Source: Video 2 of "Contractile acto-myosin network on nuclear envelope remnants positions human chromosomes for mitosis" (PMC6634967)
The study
The authors film live human cells in early mitosis, measure how widely the chromosomes are scattered in space, and test what microtubules, actin and myosin II do in chromosome positioning.

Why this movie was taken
It is part of the basic description of actin in untreated cells around nuclear envelope breakdown (NEBD). The cells are human U2OS cdk1-as cells, held in G2 with the Cdk1-as inhibitor 1NM-PP1 and released by washout so that they enter mitosis together. Red is mCherry-Lifeact, which marks F-actin; green is GFP-tubulin, which marks microtubules and also unassembled tubulin in the cytoplasm. Chromosomes are not labelled. The authors time NEBD by the entry of cytoplasmic GFP-tubulin into the nucleus. Single panel, the two colours merged. Widefield imaging, 10 to 12 z-sections 0.8 µm apart, shown as a projection in the matching figure. One frame per minute; no clock is printed, and many frames in the file are repeats. Scale bar 10 µm.

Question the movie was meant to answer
Where is F-actin in the cell as it enters mitosis, and does its distribution change over time?

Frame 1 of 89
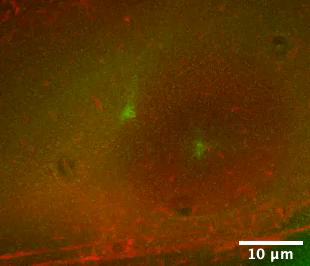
This is a human U2OS cell entering mitosis after release from Cdk1 inhibition. As Cdk1 becomes active, the two centrosomes nucleate more microtubules and move apart, the interphase microtubule network gives way to two asters, and the cell normally loosens its adhesions, dismantles stress fibres and rounds up. When the nuclear envelope breaks down, cytoplasmic tubulin floods the nuclear space and microtubules can reach the chromosomes, which are unlabelled here. The experiment asks where F-actin lies through this transition, and whether any of it sits near the nucleus, where actin and myosin II could act on chromosomes.

The cell is now in late G2 or prophase, before envelope breakdown: GFP-tubulin is still depleted from a broad nuclear region compared with the cytoplasm beside it. The centrosomes have already separated by about 12 µm, each carrying a small, compact aster. One aster sits at the nuclear border and the other overlaps the nucleus, so it probably lies on the envelope above or below it. Lifeact marks long stress-fibre-like bundles along the cell's edge, with short filaments and puncta scattered elsewhere, so adhesive actin is still partly intact. No continuous F-actin shell is evident around the nucleus; the few puncta overlying it could belong to the cortex, since this is probably a projection.

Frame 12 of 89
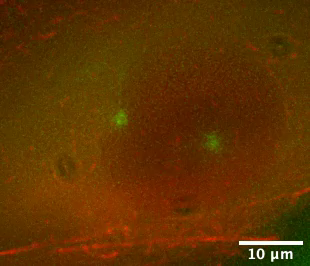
The cell is still in prophase: the nucleus keeps excluding GFP-tubulin, so the envelope remains a barrier, while the centrosomes and adhesive edge are already being reorganised. The asters have moved from about 12 to 15 µm apart, probably driven by kinesin-5 sliding antiparallel microtubules and by dynein pulling along the envelope. The aster at the nuclear border has lost its trailing microtubule bundle and become compact and round, consistent with short, dynamic mitotic microtubules replacing long interphase ones.

The cell margin nearest the cell-free corner has drawn inward by several micrometres, and short Lifeact structures over and beside the nucleus have thinned out. This fits adhesion loss and early rounding, though some long edge bundles persist. The nuclear outline is now sharper, with a trace of Lifeact along the side away from the bordering aster; it is too faint and broken to establish a perinuclear actin layer yet.

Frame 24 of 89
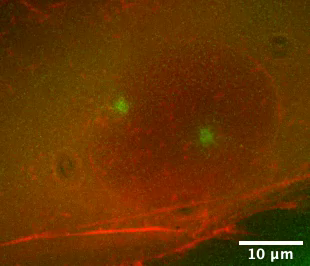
The cell is still in prophase, but F-actin is now gathering at the nuclear border while the envelope remains closed. GFP-tubulin is still kept out of the nucleus, yet Lifeact traces a thin arc along the side away from the bordering aster, and a fainter, broken one on the opposite flank. The arc builds up late in the interval and follows the nuclear outline, which strengthens the case for perinuclear actin on the cytoplasmic face of the envelope. It is not a closed shell, and endoplasmic reticulum crowding or soluble probe could contribute.

The free margin keeps retracting, leaving tapered Lifeact processes that are probably retraction fibres or residual adhesions. Edge bundles have drawn together and look stronger, so myosin II is probably tensing them as the cell contracts. Lifeact puncta over the nucleus have increased, so their earlier thinning was not a lasting loss. The asters stay about 14–15 µm apart, so separation has stalled for now.

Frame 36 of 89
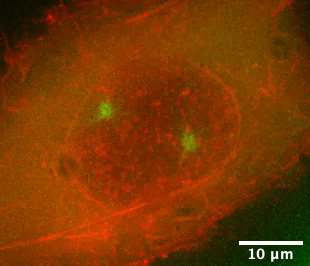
F-actin is now assembling along most of the nuclear surface while the envelope stays closed, since the nucleus still excludes GFP-tubulin. The broken Lifeact arcs have extended into a thin, nearly continuous outline that follows the envelope. It is least certain on the side toward the free margin, where a straight bundle and a former edge bundle, now bent along the nucleus, overlap it. Lifeact patches over the nucleus have roughly tripled in number and are much denser there than over neighbouring cytoplasm, so at least some probably lie on the envelope's upper or lower surface. Cortical actin above the darker nucleus could still contribute.

The cell is meanwhile rounding: margins on opposite sides have pulled in, leaving ragged, spiky actin, while the strongest straight bundles have weakened and broken up, consistent with adhesion loss. The nucleus has become more compact, about 28 instead of 30 µm across. The tubulin-free space stays deeply indented at the bordering aster, yet the Lifeact outline passes about 3.5 µm outside that aster. The centrosome therefore probably sits in a pocket of the envelope, with the actin layer spanning the pocket's mouth or lying at another height. The asters dip to about 13 µm apart and return to about 14, so the actin change is not accompanied by net centrosome separation.

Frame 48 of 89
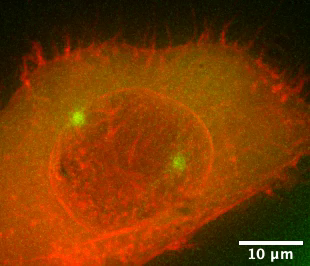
The nuclear barrier still holds while the perinuclear F-actin completes its rim. GFP-tubulin in the main body of the nucleus stays at roughly 0.6 of the level just outside, as it was at the start of the interval, so NEBD has not clearly begun. The zone between the second aster and the rim is less depleted, at about 0.8 and up slightly from about 0.7. The envelope may slope or fold beneath that aster, or it may be starting to leak there; a projection cannot separate these. Lifeact has filled in the side facing the retracting margin and now forms a sharp rim around most of the nucleus, weaker near the bordering aster and obscured by bundles on the opposite side. Over the nucleus, puncta first multiply further and then, in the last minute, partly give way to short strands, suggesting that this actin is being remodelled, whether on the envelope or in the cortex.

The asters have resumed separating, from about 14 to 17 µm. Much of this comes from the bordering aster leaving its pocket and reaching the rim, where dynein on the envelope could hold it. In other cells of this line, perinuclear actin opposes kinesin-5-driven separation (PMC7262599), so outward motion while the rim strengthens shows that it does not block separation here. Rounding has accelerated: the far margin has swept inward, leaving a fringe of retraction fibres, and the rim's long axis has shortened from about 28 to 26 µm.

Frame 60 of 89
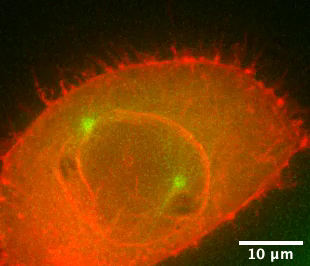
The cell is now passing through NEBD, and the perinuclear F-actin thickens and draws inward as the barrier fails. GFP-tubulin in the nucleus climbs steadily from roughly 0.6 to 0.9 of the surrounding cytoplasm over four minutes, consistent with tubulin entering through a progressively leaky envelope, although part of the early rise could be cytoplasm stacking above the nucleus as the cell rounds.

The Lifeact rim has become thicker and brighter, and the area it encloses falls from about 460 to 410 µm² before it splits. On the flank next to the bordering aster, a faint inner line appears and becomes, by the end, a strong inner arc about 3 µm inside the outer one; taking the inner arc as the rim, the area is about 360 µm². Contraction of the actin with the envelope would explain this, and in human cells the perinuclear network contracts through myosin II right after NEBD (PMC13258745). A fold or overlapping heights could also look double. Puncta over the nucleus have largely cleared, leaving a few strands.

The asters remain about 17 µm apart. The microtubule bundle that one of them already sent along the nucleus has thickened. The outer margin has retracted further into a smooth Lifeact-rich cortex with retraction fibres, as the cell rounds up.

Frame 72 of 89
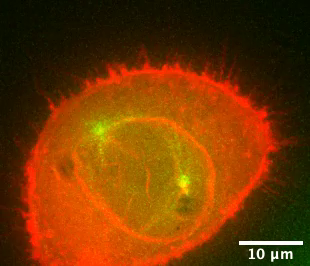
The nuclear envelope has now lost its barrier function. GFP-tubulin in the nuclear space passes the cytoplasmic level within the first minute of the interval and goes on to exceed it by roughly a third, so NEBD is complete early here. The excess means that tubulin is being concentrated in this space, probably by microtubule assembly and binding. Microtubules from both asters now reach into the former nuclear space, where they could contact the unlabelled chromosomes. The asters hold at about 17 µm apart and then close to between 15 and 16 late in the interval.

The perinuclear F-actin outlives the barrier and keeps contracting: the enclosed area falls from about 360 to 320 µm², mostly in the first two minutes, and the rim shortens slightly along its length and by about 1.5 µm across. It therefore does not depend on a sealed envelope and probably stays with envelope remnants. Its double arcs have resolved into mostly one rim, leaving a stub, and a gap has opened beside the bordering aster. Curved Lifeact strands persist over the nuclear region. A bright Lifeact patch also builds up beside the other aster; it could be actin at the centrosome or a folded piece of the network.

The cell also rounds further, its sides drawing in by several micrometres while the cortical F-actin thickens and retraction fibres remain.

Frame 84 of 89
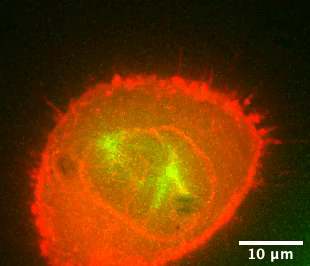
The cell has moved into early prometaphase, and its two asters are building a spindle inside the former nuclear space while the perinuclear F-actin shrinks and weakens around them. GFP-tubulin now marks denser asters with bundles spreading between them. The longest bundles probably run toward the unlabelled chromosomes, some perhaps as kinetochore fibres. The asters come together steadily, by a little over 1 µm each minute, from between 15 and 16 to about 11 µm apart. Losing envelope anchorage while minus-end-directed motors pull inward could explain this, but a spindle axis tilting in depth would also look shorter.

The Lifeact rim draws in by about 1.5 µm in both directions, and its enclosed area falls by about 15%, so contraction continues. It also becomes thinner, fainter and wavy, with a notch on the side between the asters, and the gap beside the first aster widens, so actin disassembly or buckling of envelope remnants probably contributes. Strands over the nuclear region become kinked and looped, as slack or compressed remnants might, and the most prominent one has faded.

The cortex retracts another 1–2 µm and gains rounded, bleb-like bulges, consistent with rising actomyosin tension.

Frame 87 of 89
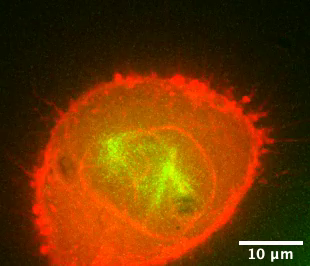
The early spindle keeps condensing inside the former nuclear space while the perinuclear F-actin loses material without shrinking further. The Lifeact rim fades and thins, especially beside the aster nearer the rim. Yet it spans almost the same area as before, so net contraction has paused over what is probably a single one-minute step. Its wavy flank near the other aster has become a smooth, convex arc. That weakens the idea of progressive buckling and suggests that the actin, still probably on envelope remnants, is relaxing or being rearranged as it disassembles.

The asters move about 1 µm closer, to roughly 9–10 µm apart, though spindle tilt could still contribute. Their GFP-tubulin spreads into broader fans, and the paired bundles from one aster keep their direction, consistent with microtubules being stabilised by contacts with the unlabelled chromosomes.

The cortex barely retracts, but its bulges and retraction fibres rearrange, so the actomyosin surface stays active.

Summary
Entry into mitosis remodels actin and microtubules together: the cell releases its adhesions and rounds, while the centrosomes prepare a spindle that reaches the chromosomes once the envelope opens. Each new image is held for three file frames, so three frames are one minute and the file covers about 29 minutes. At the start the nucleus excluded GFP-tubulin, two asters lay 12 µm apart, and Lifeact marked long edge bundles. By minute 8 (frame 24) a thin Lifeact arc followed part of the nuclear border. By minutes 12–16 (frames 36–48) it had become a nearly continuous rim, while the margins retracted, leaving retraction fibres. GFP-tubulin in the nucleus began to rise at about minutes 17–18 (frames 51–54) and passed the cytoplasmic level at minute 21 (frame 63), marking NEBD. The rim thickened and drew in most quickly during this entry, from about 420 to 310 µm² between minutes 18 and 23. It outlived the barrier, then shrank more slowly to about 270 µm² and faded by minutes 28–29 (frames 84–87). The asters, up to 17–18 µm apart around NEBD, came to about 10 µm as their microtubules thickened into an early spindle. The rounded cortex became rich in F-actin.

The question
F-actin lies in three main places: adhesive bundles and puncta early, a thickening cortex with retraction fibres later, and a rim around the nucleus, with puncta and then strands over the nucleus. Its distribution clearly changes. The rim is absent at frame 1, partial at 24, nearly continuous at 36–48, strongest around 60–72, and thinner and fainter at 84–87. It therefore forms before NEBD, contracts as the envelope opens, and persists for at least eight minutes after the barrier is lost. The movie answers where and when clearly for the cortex and rim, in one cell. It answers only partly whether the rim sits on the envelope's cytoplasmic face, since no envelope marker is present and projection mixes heights; other work places it there (PMC13258745). Myosin II is not tested here, and whether the rim moves chromosomes is not answered.

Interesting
1. The rim is weak beside the bordering aster before NEBD (frames 45–48), strong there at 60–66, then open again from 72 to the end. Dynein-driven pulling or dense microtubules could exclude actin or deform the envelope there. Confidence is moderate for the gap and low for the cause. Image the rim with an envelope marker and inhibit dynein.

2. The nucleus narrows before tubulin enters, from about 30 to 26 µm (frames 24–48), and the rim then shrinks faster during NEBD. The early phase could be volume loss, actomyosin squeezing, or the nucleus growing taller as the cell rounds. The fast phase fits the myosin II-dependent contraction reported after NEBD in human cells (PMC13258745). I am fairly sure of the narrowing, not of any volume change. Measure volume in three dimensions, with and without myosin II or rounding inhibitors.

3. The asters approach each other after NEBD, from between 15 and 16 to about 10 µm in five minutes (frames 72–87). Loss of envelope anchorage could let inward motors dominate, or the shrinking rim could confine the spindle. Confidence is moderate, because tilt also shortens the distance. Track centrosomes in three dimensions after disrupting actin or inhibiting kinesin-14 or dynein.

